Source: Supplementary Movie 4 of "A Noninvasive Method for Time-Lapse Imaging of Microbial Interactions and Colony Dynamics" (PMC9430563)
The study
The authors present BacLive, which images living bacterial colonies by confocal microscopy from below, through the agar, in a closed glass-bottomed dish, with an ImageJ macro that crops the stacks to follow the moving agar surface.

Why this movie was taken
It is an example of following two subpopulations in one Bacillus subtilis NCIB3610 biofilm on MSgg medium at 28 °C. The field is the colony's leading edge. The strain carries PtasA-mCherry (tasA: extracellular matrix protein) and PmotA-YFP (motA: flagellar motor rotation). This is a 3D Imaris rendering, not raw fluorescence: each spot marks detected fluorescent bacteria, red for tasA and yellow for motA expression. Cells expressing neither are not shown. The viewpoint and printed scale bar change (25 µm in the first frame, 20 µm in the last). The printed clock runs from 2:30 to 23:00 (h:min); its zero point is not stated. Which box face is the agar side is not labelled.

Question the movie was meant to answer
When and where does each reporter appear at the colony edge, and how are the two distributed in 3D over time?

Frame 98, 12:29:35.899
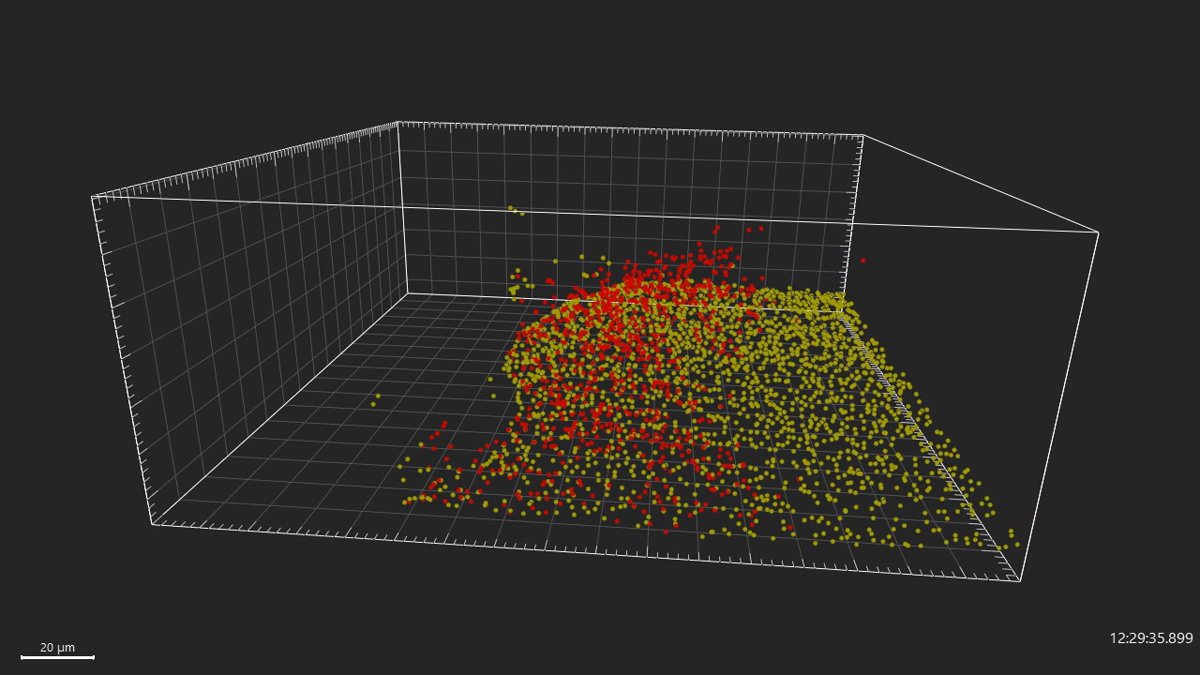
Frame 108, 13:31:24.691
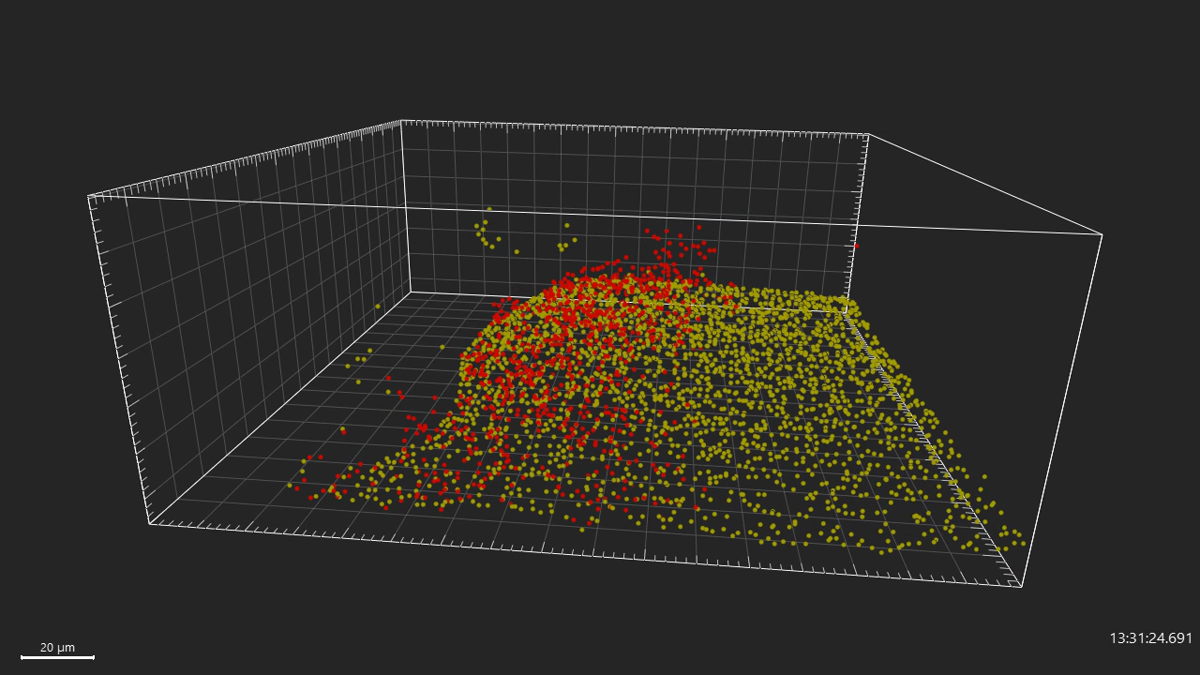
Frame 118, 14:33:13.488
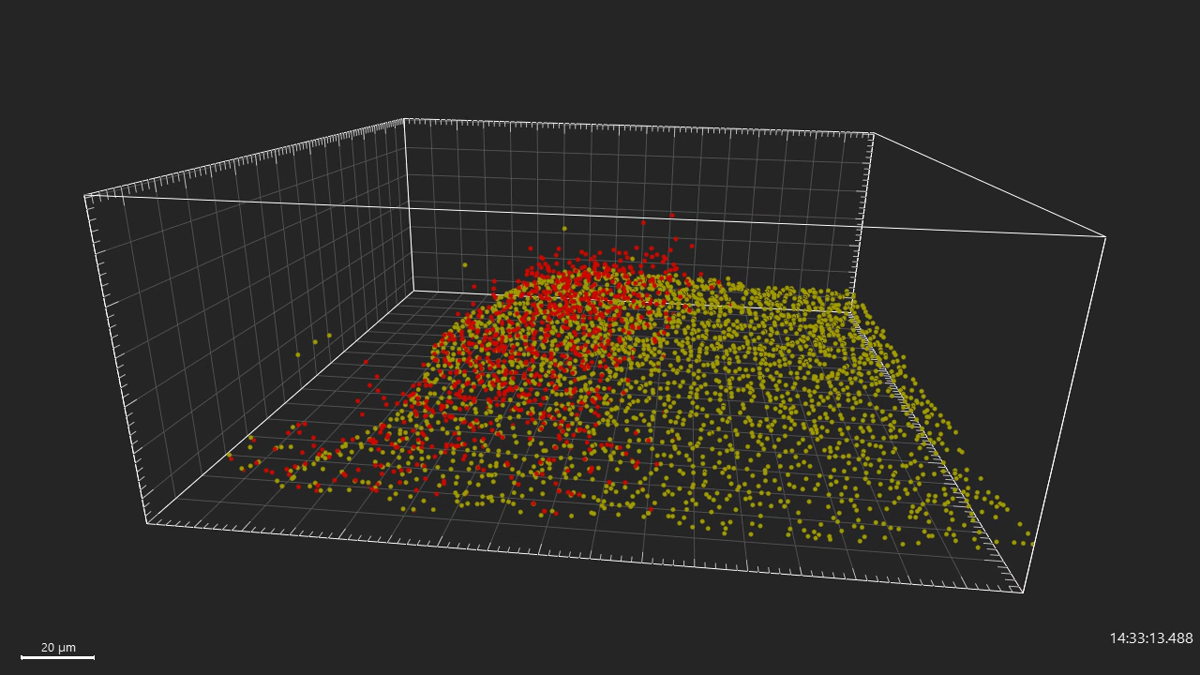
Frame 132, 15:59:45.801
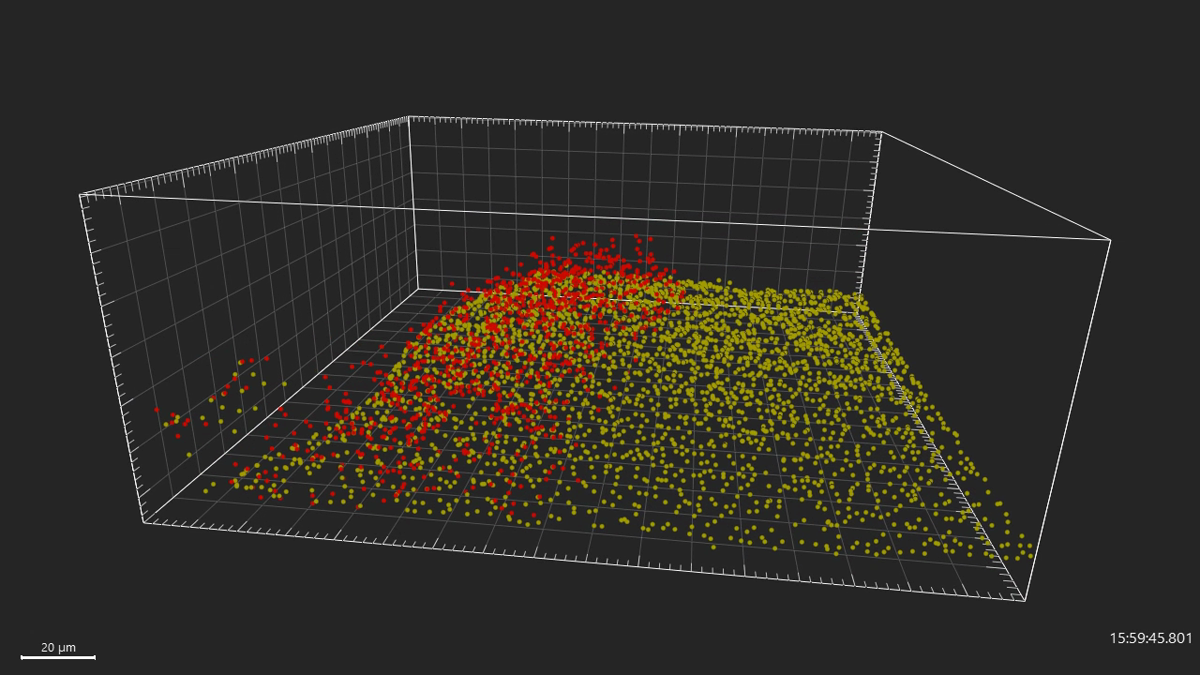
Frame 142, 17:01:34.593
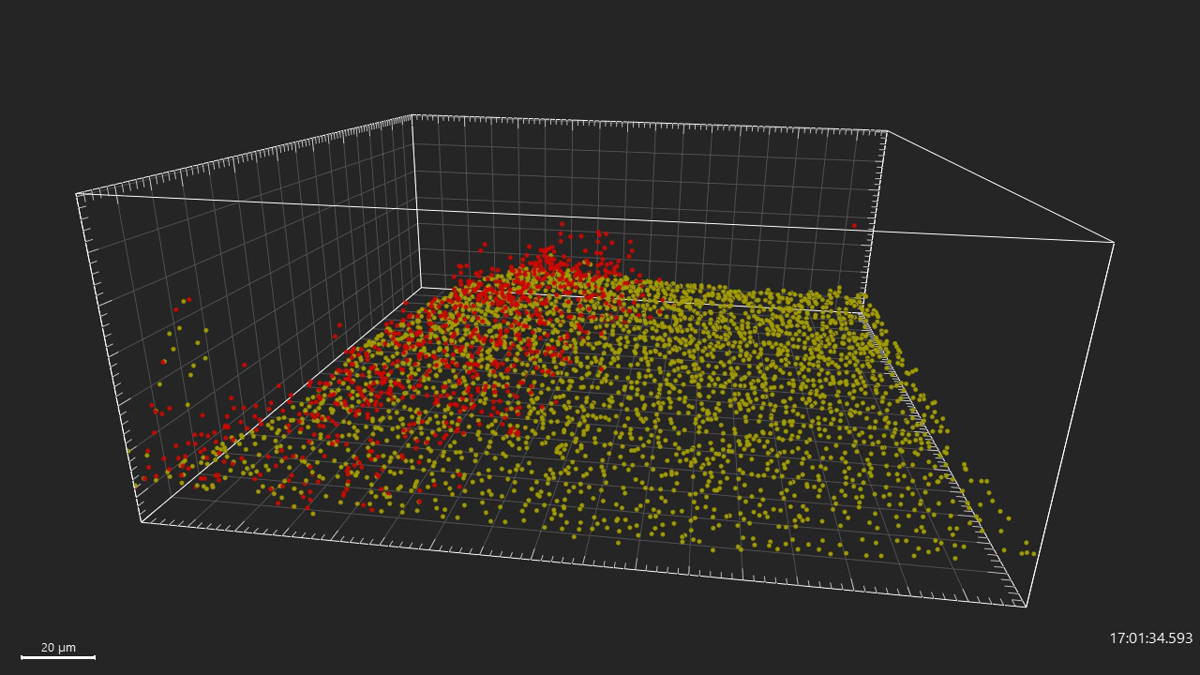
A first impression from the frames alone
The colony separates into a moving tasA-rich front zone and a mechanically settled motA-expressing interior. Seen in the frames: the arrangement of tasA-positive cells steps forward at each update while the motA-positive constellation behind keeps its positions. Stage drift would move both together. This suggests that growth and pushing act only in a front zone, and that the reporter pattern coincides with a mechanical boundary. It is not known whether the boundary is set by expression or only by position, because motA-positive cells inside the belt have not been shown to stay still or to move.

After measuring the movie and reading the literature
Matrix cells creep forward while base cells stay
At the edge of one growing Bacillus subtilis colony, the traceable cells switched on for a matrix gene creep outward, more slowly the farther they lie behind the front, while the traceable cells switched on for a flagellar motor gene mostly stay put behind the front, with no sharp line between moving and still.

The test the claim most needs, moving versus still cells at the same height, cannot be run: one projection gives no cell heights. And the reader's own refuting condition, a smooth decline without a transition, is met.

The reader saw a tasA belt stepping forward over a motA ground that keeps its places. By eye this was not established. The data refresh only every ~31 min; in between only the camera moves. Across a refresh, raw spots match at chance in both colours.

Part of the claim survives once camera motion and a shared vertical jump are removed. The jump fits the paper's floating z-crop and the sawtooth in Fig 4D. Behind the front, motA spots return to the same place in 24 of 24 refreshes (chance about 12). tasA spots reappear about 8 px forward and 5 px up in 23 of 24, at a position learned from half of the refreshes and confirmed in the other half (z 6.0 and 6.6; null maximum 3.6). At the same projected distance as the rear of the belt, motA is still in 21 of 24 refreshes and shows no forward excess (12 of 24). Controls at the mirrored position and between colours are null. These statements concern the 5-15% of spots that can be matched, in one colony.

No sharp line separates moving from still. Stationary motA rises from about 2% near the front to 10% at the rear, and tasA steps shorten from about 14 to 8 px, the two frontmost values being weak. What motA cells do inside the front belt is unresolved: neither movement nor stillness passed the held-out test. Other evidence is mixed: a broader-smoothed peak test missed significance for tasA, and Supplementary Fig 1C shows motA loops at an edge rearranging within 75 min.

The belt and its cells are not the same thing. The belt's rear edge advances about 0.033 box widths per refresh, against 0.018 for the commonest matched tasA step, so tasA detection must be lost at the rear. Whether by switching off, death or dimming is untested. At the very front the mismatch is smaller.

The best reading is a layered, graded creep: upper biomass carried outward over a settled base. That height is the cause is inferred from Fig 4D and Supplementary Fig 1A. The kinematics are essentially known: PMC9486643, in the same strain, found outward motion at the air side and none at the agar side, lost in matrix mutants. What remains new is the reporter identity of movers and stayers in one field. The original Imaris spot heights would settle the rest.

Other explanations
1. Lateral mechanical boundary (first reader). For: rear motA still in 24/24 updates. Against: no step; motA retention rises smoothly from front to rear and tasA steps shorten with distance, which is the reader's own refuting condition. About 10% as a sharp boundary.
2. Expression decides who moves, at the same height. For: motA at 0.25-0.45 still in 21/24 while tasA is forward in 23/24. Against or untested: heights unknown; motA intermixed with tasA in the image had a weak forward part (z 3.8) that failed the held-out test; Supplementary Fig 1C shows motA loops at a colony edge rearranging within 75 min, so motA cells are not generally fixed. About 15%.
3. Pure turnover mimicking tasA movement: as sole cause rejected by the displaced pair peak on held-out updates (z 6.0, 6.6); likely contributes to belt advance. About 5%.
4. Camera, z-crop or detection artefact: camera smooth through updates; the z-crop moves both colours together; mirror and red-to-yellow controls null. Shape-related bias in a rendered projection cannot be fully excluded. About 5%.

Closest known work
Nearest: PMC9486643 (opened). Same strain NCIB 3610; tracked features mostly fall behind the leading edge; slow outward biomass movement at the air interface (0.87 µm/min versus 4.25 µm/min edge expansion), no gross outward movement at the agar interface; air-side movement absent in matrix mutants. Left as new: reporter identity of the moving and still cells in one field, and a tasA rear edge that retreats faster than nearby matched cells move. Differs: constitutive labels, faces imaged separately, much faster colonies.
PMC6491038 (opened): tapA-reporter zone at the periphery travelling with the front at fixed shape. Differs: ~1 mm zone, no cell tracking.
PMC4403855 (opened): matrix-cell bundles push outward at the edge, helped by surfactin producers. Differs: sliding colonies, no motA layer.
PMC10661151, PMC8609973 (not opened; abstracts).

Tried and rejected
Naive frame differencing and nearest-neighbour matching: chance-level retention in both colours, a false negative from the unmodelled vertical jump. Small single-update windows: nothing above the mirror null. Whole-region search: tasA not above mirror null. First camera-continuity script failed, rewritten. Broad-smoothed peak test: tasA z 5.3 versus null max 6.0, belt motA z 4.0 versus 4.1, not significant. Forward-moving motA in the belt: suggestive in a check, failed held-out, withdrawn. 'Belt about twice as fast as its cells everywhere': narrowed, since tasA steps are longer at the front. Red-to-yellow pairing: none. Per-cell height from camera parallax: judged too imprecise, not run.

